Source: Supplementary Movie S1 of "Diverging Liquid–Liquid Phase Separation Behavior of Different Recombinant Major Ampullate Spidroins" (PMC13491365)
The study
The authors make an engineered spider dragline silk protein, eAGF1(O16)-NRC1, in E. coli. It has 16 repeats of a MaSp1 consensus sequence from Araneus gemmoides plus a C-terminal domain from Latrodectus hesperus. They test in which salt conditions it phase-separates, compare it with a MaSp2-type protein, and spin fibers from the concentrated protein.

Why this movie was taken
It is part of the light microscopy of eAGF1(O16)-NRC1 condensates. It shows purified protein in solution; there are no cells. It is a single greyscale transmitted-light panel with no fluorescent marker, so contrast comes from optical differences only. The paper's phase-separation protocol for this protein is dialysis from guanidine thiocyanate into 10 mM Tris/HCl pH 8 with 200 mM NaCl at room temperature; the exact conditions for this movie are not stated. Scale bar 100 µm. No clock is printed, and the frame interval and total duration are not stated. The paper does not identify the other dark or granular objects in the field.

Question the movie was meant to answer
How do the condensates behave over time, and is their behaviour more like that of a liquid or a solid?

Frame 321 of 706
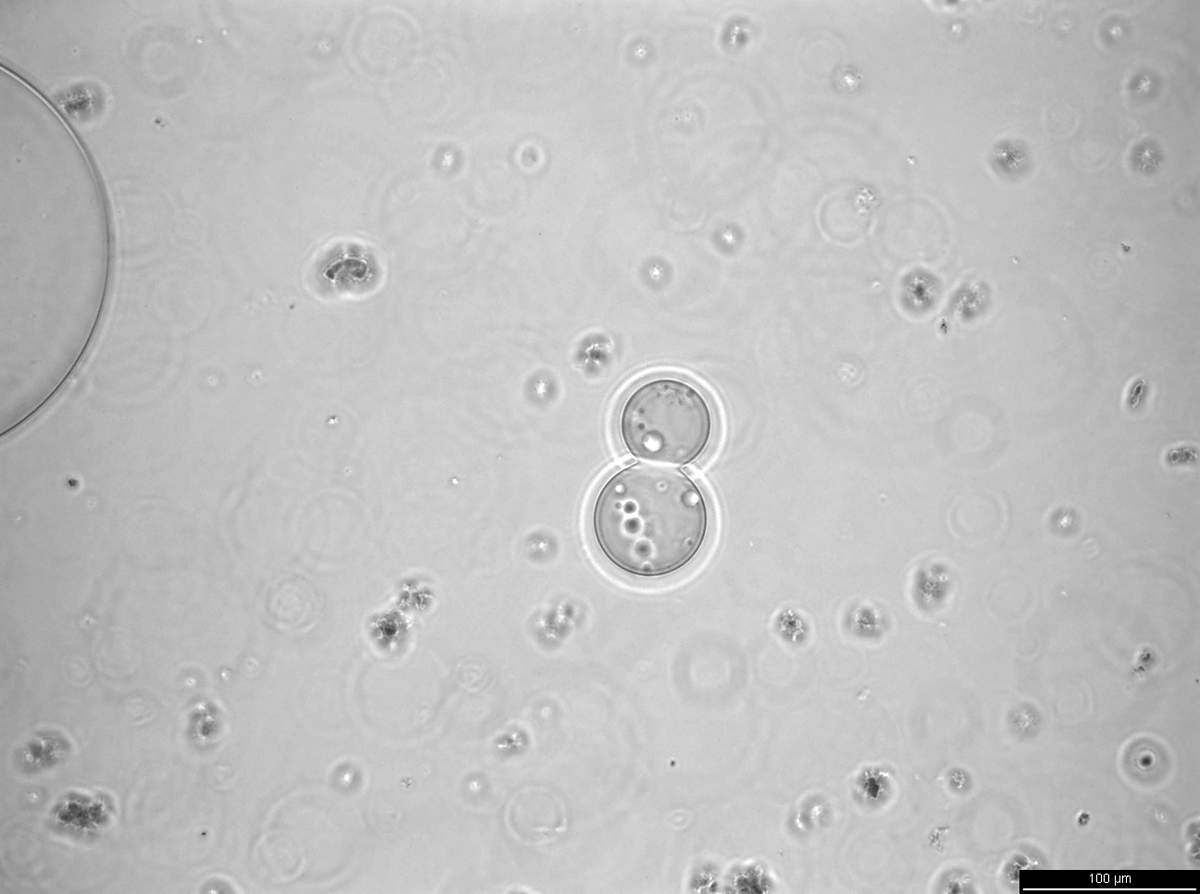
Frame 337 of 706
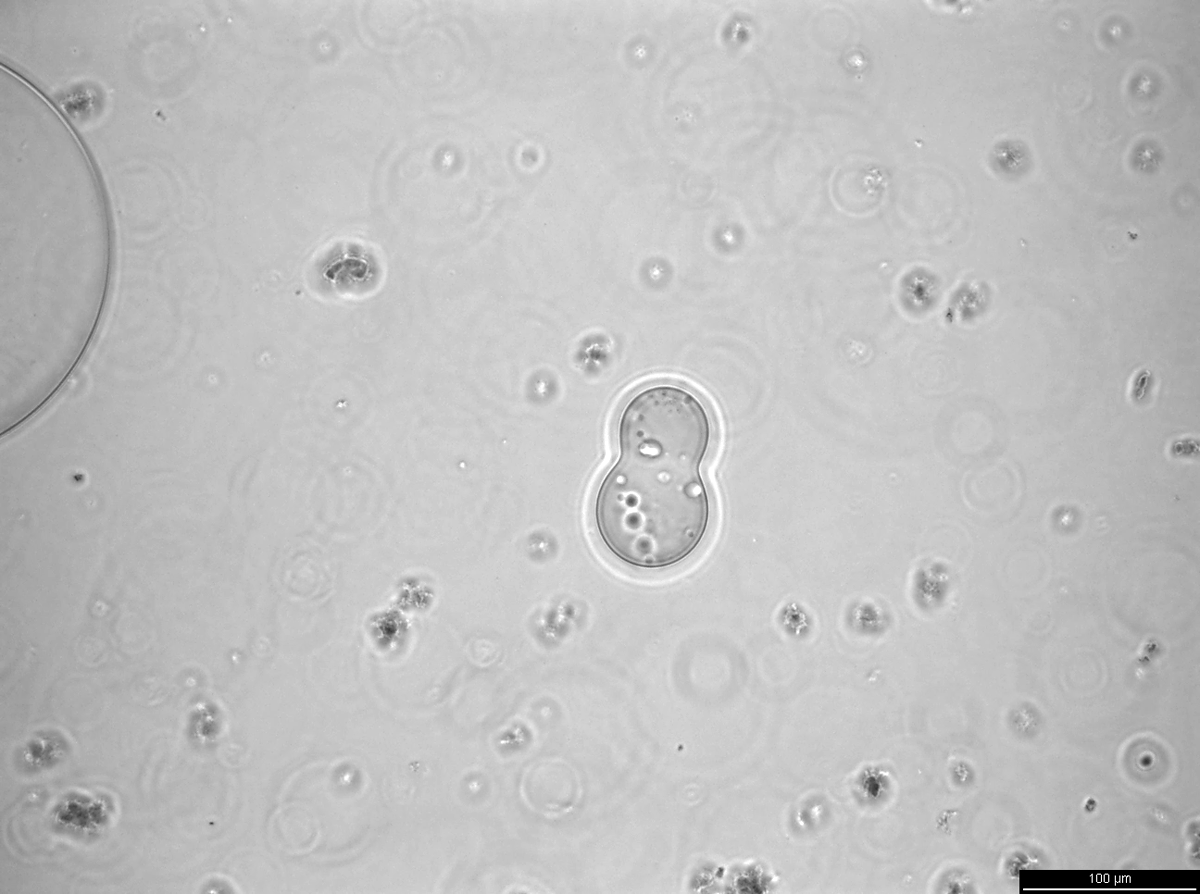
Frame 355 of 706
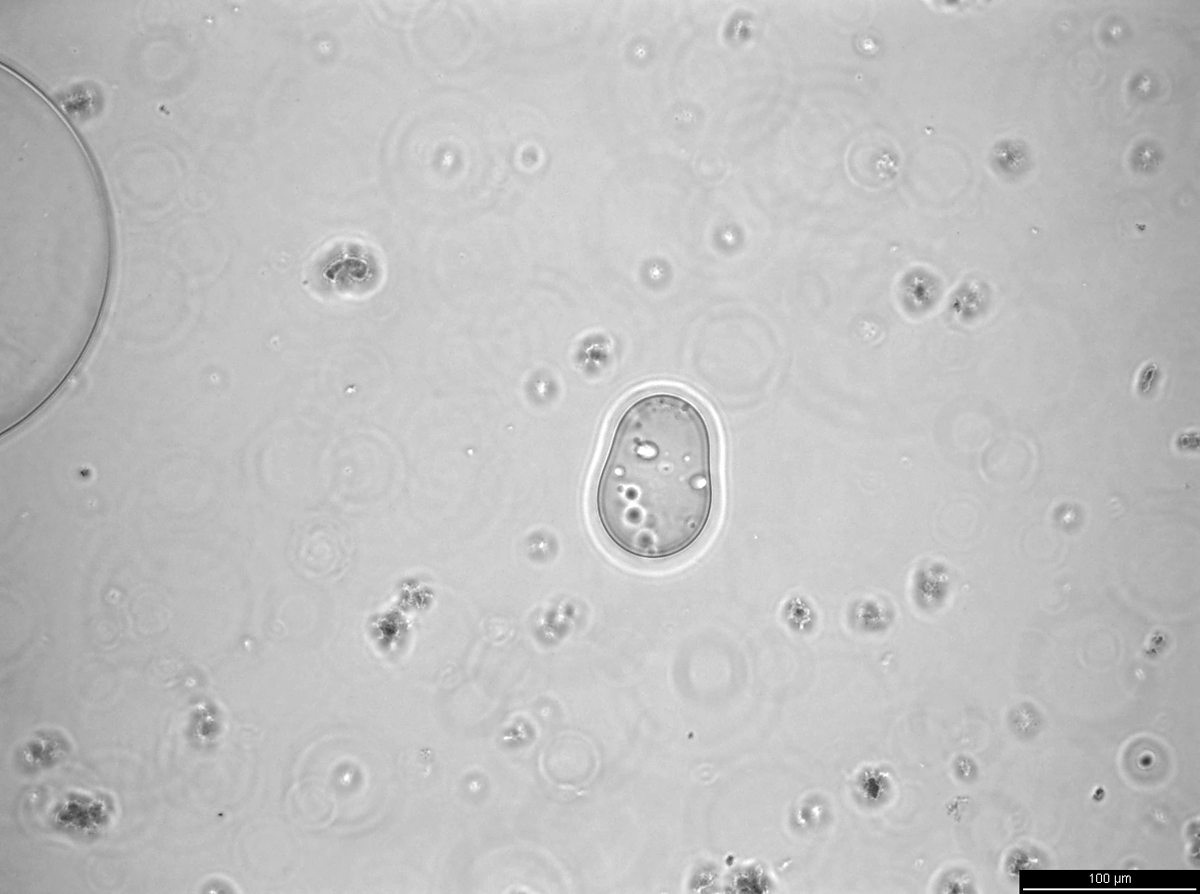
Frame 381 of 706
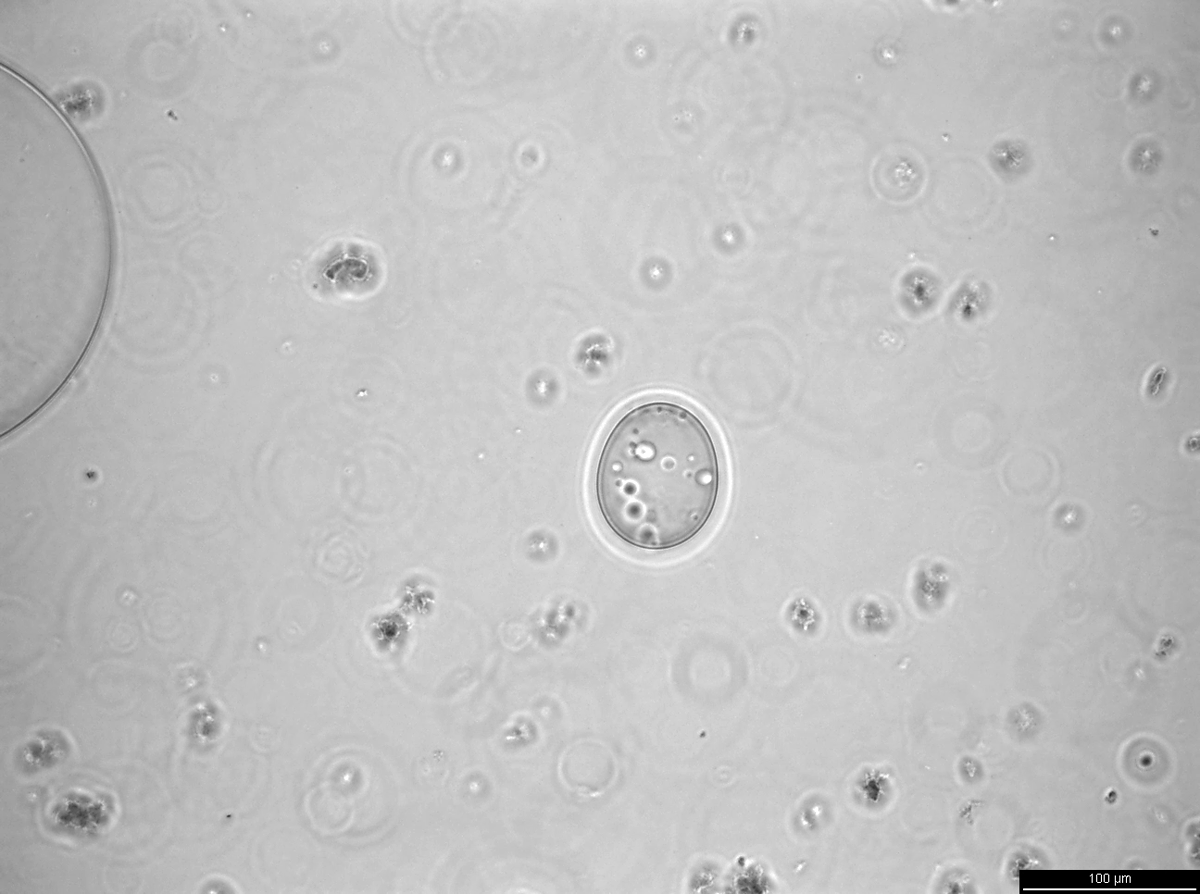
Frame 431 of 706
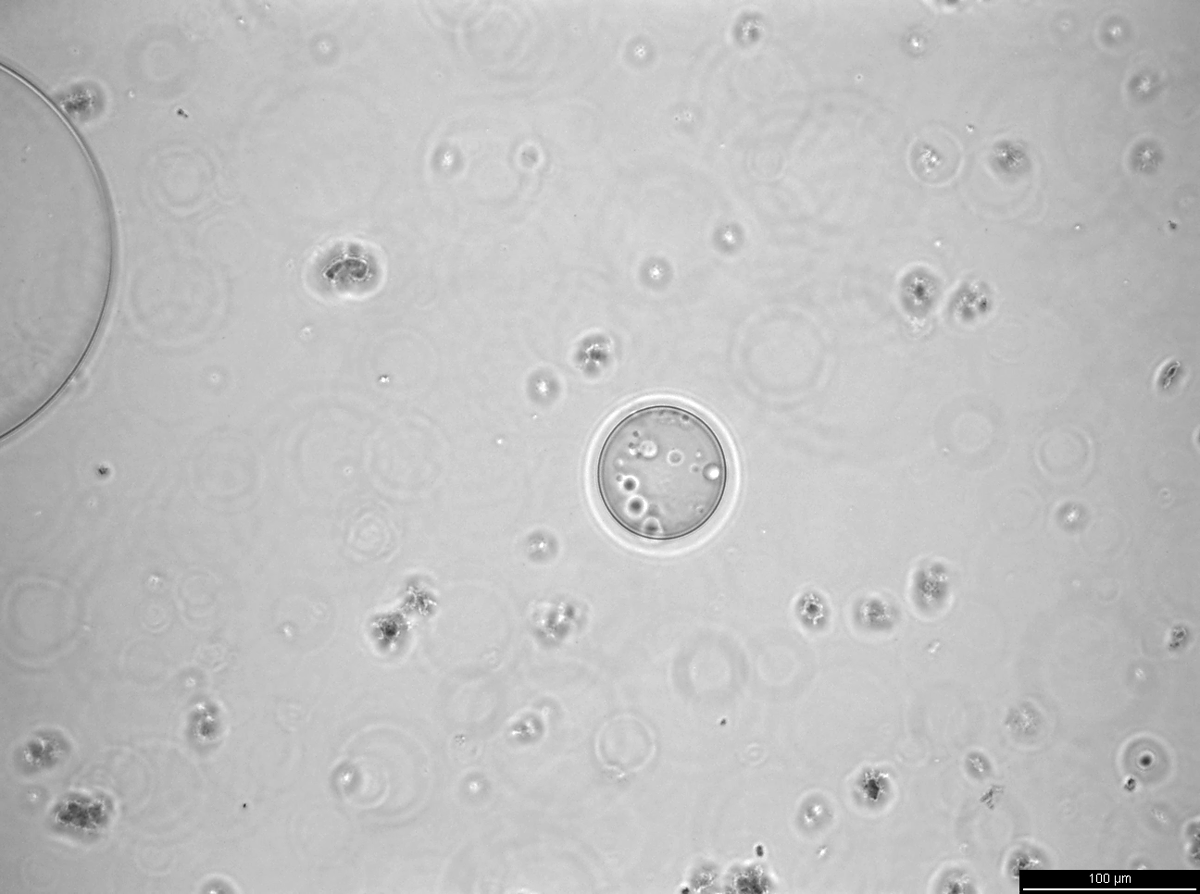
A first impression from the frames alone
A trapped inclusion stays stretched longer than its size predicts. Seen: the inclusion (roughly 10 µm across) is flattened crosswise at frames 337-342, with an aspect ratio near 2. It is still clearly elongated and becomes tilted at 355-363, and is only close to round by about 381-403. Inference: the notes' late rounding constant (about 30 frames for a 37.5 µm radius) implies a viscosity/tension ratio near 0.8 frames per µm. A low-viscosity pocket of 5 µm radius with the same tension should then relax in about 5 frames and follow the instantaneous strain. The peak flattening fits the strain rate while the neck widens, but the slow recovery does not fit so well. A skin or elasticity around the inclusion, a lower local tension, an adhering small neighbour or two overlapping pockets could explain it. The inclusion acts as a second, smaller rheometer inside the droplet. The notes used its rounding only as evidence of fluid contents.

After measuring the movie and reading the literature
Trapped bubble's slow rounding fits ongoing stretching
In one merging pair of spider-silk protein droplets, a trapped pocket of fluid stays flattened for tens of frames while the liquid around it is still being stretched, so its slow rounding does not by itself require a stiff or unusual surface.

What cannot be tested comes first: there is one fusion, one movie, no clock, no depth and no label, so inner tension and contents are inferred. Of five inclusions measured, one gives a clear test, one is weakly consistent, one is mixed and two are uninformative.

Two liquid droplets of recombinant spider silk protein merge from about frame 317. A pocket in the former upper droplet is squashed crosswise as the neck opens. The first reader thought it stayed squashed longer than its size should allow, and suggested a skin, elasticity or lower tension.

The flattening is real but smaller than described. The outline reaches an aspect ratio of 1.46 at frame 339; the value near 2 belongs to the bright lens-like core, already elongated before fusion when the outline is near round. Recovery is slow: 32 frames from frame 345.

The premise that local stretching had faded is wrong. Neighbouring inclusions show a strain rate of 0.011 per frame at 339 and still 0.004 at 381, decaying over 42 frames. A fast-relaxing pocket must then also decline slowly, because it is continually re-stretched. Deformation lags strain by about four frames, and the tilt follows the turning strain axis.

The host's late rounding time (33.6 frames, 65 px radius) predicts 6.7 frames for a watery pocket of this size at equal tension (inference). A driven-drop model fits 5.3-7.8 frames with fixed amplitude, 3-4 with free amplitude, and 8-10 when the side crowded by small inclusions is masked. Values of 15 or more fit worse in every fit. So no marked anomaly is needed, although a tension about a third lower is not excluded.

Against this reading: with no free parameter the curve is too low at the peak and too high at 393-401, and the best free amplitude exceeds theory. A lower inclusion elongates vertically and rounds when its neighbours stop separating, but a wider strain map there gives it a relaxation time of 10-20 frames against 5.4 expected. The rim inclusion appears elongated to the end, but its outline merges with the droplet wall.

The paper reports only that fusion occurs; its figures could not be opened. Equal inner and outer tension was shown in RNA condensates (PMC9908939), and the drop equation is established (PMC8000871). This is one silk example of a known kind, so it scores low.

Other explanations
Elastic skin or lower inner tension: needs tau well above 7. For the main inclusion tau of 15 or more fits worse in every fit, and the lag is 4 frames, but tau up to 10, i.e. tension about a third lower, is not excluded. dkL1's longer tau with the wide strain map leans this way, though that map is unreliable there. About 10%.
Optical or focus effect: explains the apparent ratio of 2 (core non-round before fusion), but the dark ring also deforms and follows the strain axis. As the whole explanation about 7%; as a contributor very likely.
Adhering small inclusions or overlapping pockets: several sit at the left edge; masking that side keeps the course but lengthens fitted tau from 3-8 to 8-10. As main cause about 8%.

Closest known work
PMC9908939 (passages opened), nearest: trapped dilute-phase droplets inside RNA condensates. Aspect-ratio decays for condensates fusing, trapped droplets fusing, and a trapped droplet fusing with the outside give very similar inverse capillary velocities, so inner and outer tensions are very similar. Left as new here: only a single example in a spider-silk protein, read from flow-driven flattening during host fusion, and less precise.
PMC8000871 (opened): gives dD/dt = 5/(2η+3) x strain rate minus a tension term for a drop in extensional flow. Same physics; microfluidic, ordinary fluids.
PMC8514506 (opened): condensate fusion time depends on shear relaxation as well as viscosity/tension; outer shape only.
PMC10311596 (opened): spidroin droplets fuse; no inclusion deformation in the passages found.
PMC10275875 (abstract passages only): vacuole growth and popping in DNA droplets.
PMC12594852 (search abstract only): hollow condensates whose inner surface differs from the outer one.

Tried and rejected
Ransac ellipse fitting returned no output; replaced by a robust polar fit. Bright-core outline rejected: jumps, and non-round before fusion. Core-shape fits also give short tau with free amplitude (3-4) but inflated amplitude. Rim ('right') inclusion rejected because the fitted outline includes the droplet wall; its D of 0.11-0.18 to frame 689 would otherwise count against a simple reading. dkL1 as an internal control was downgraded: pair stretching supports it, the four-point strain map does not. dkL2 uninformative. Left-sector masks are unreliable before fusion, and the wider one at later frames too. Host contour fails on the upper lobe at 341, so early host values were not used for the late time constant. No frozen frames in 301-431.

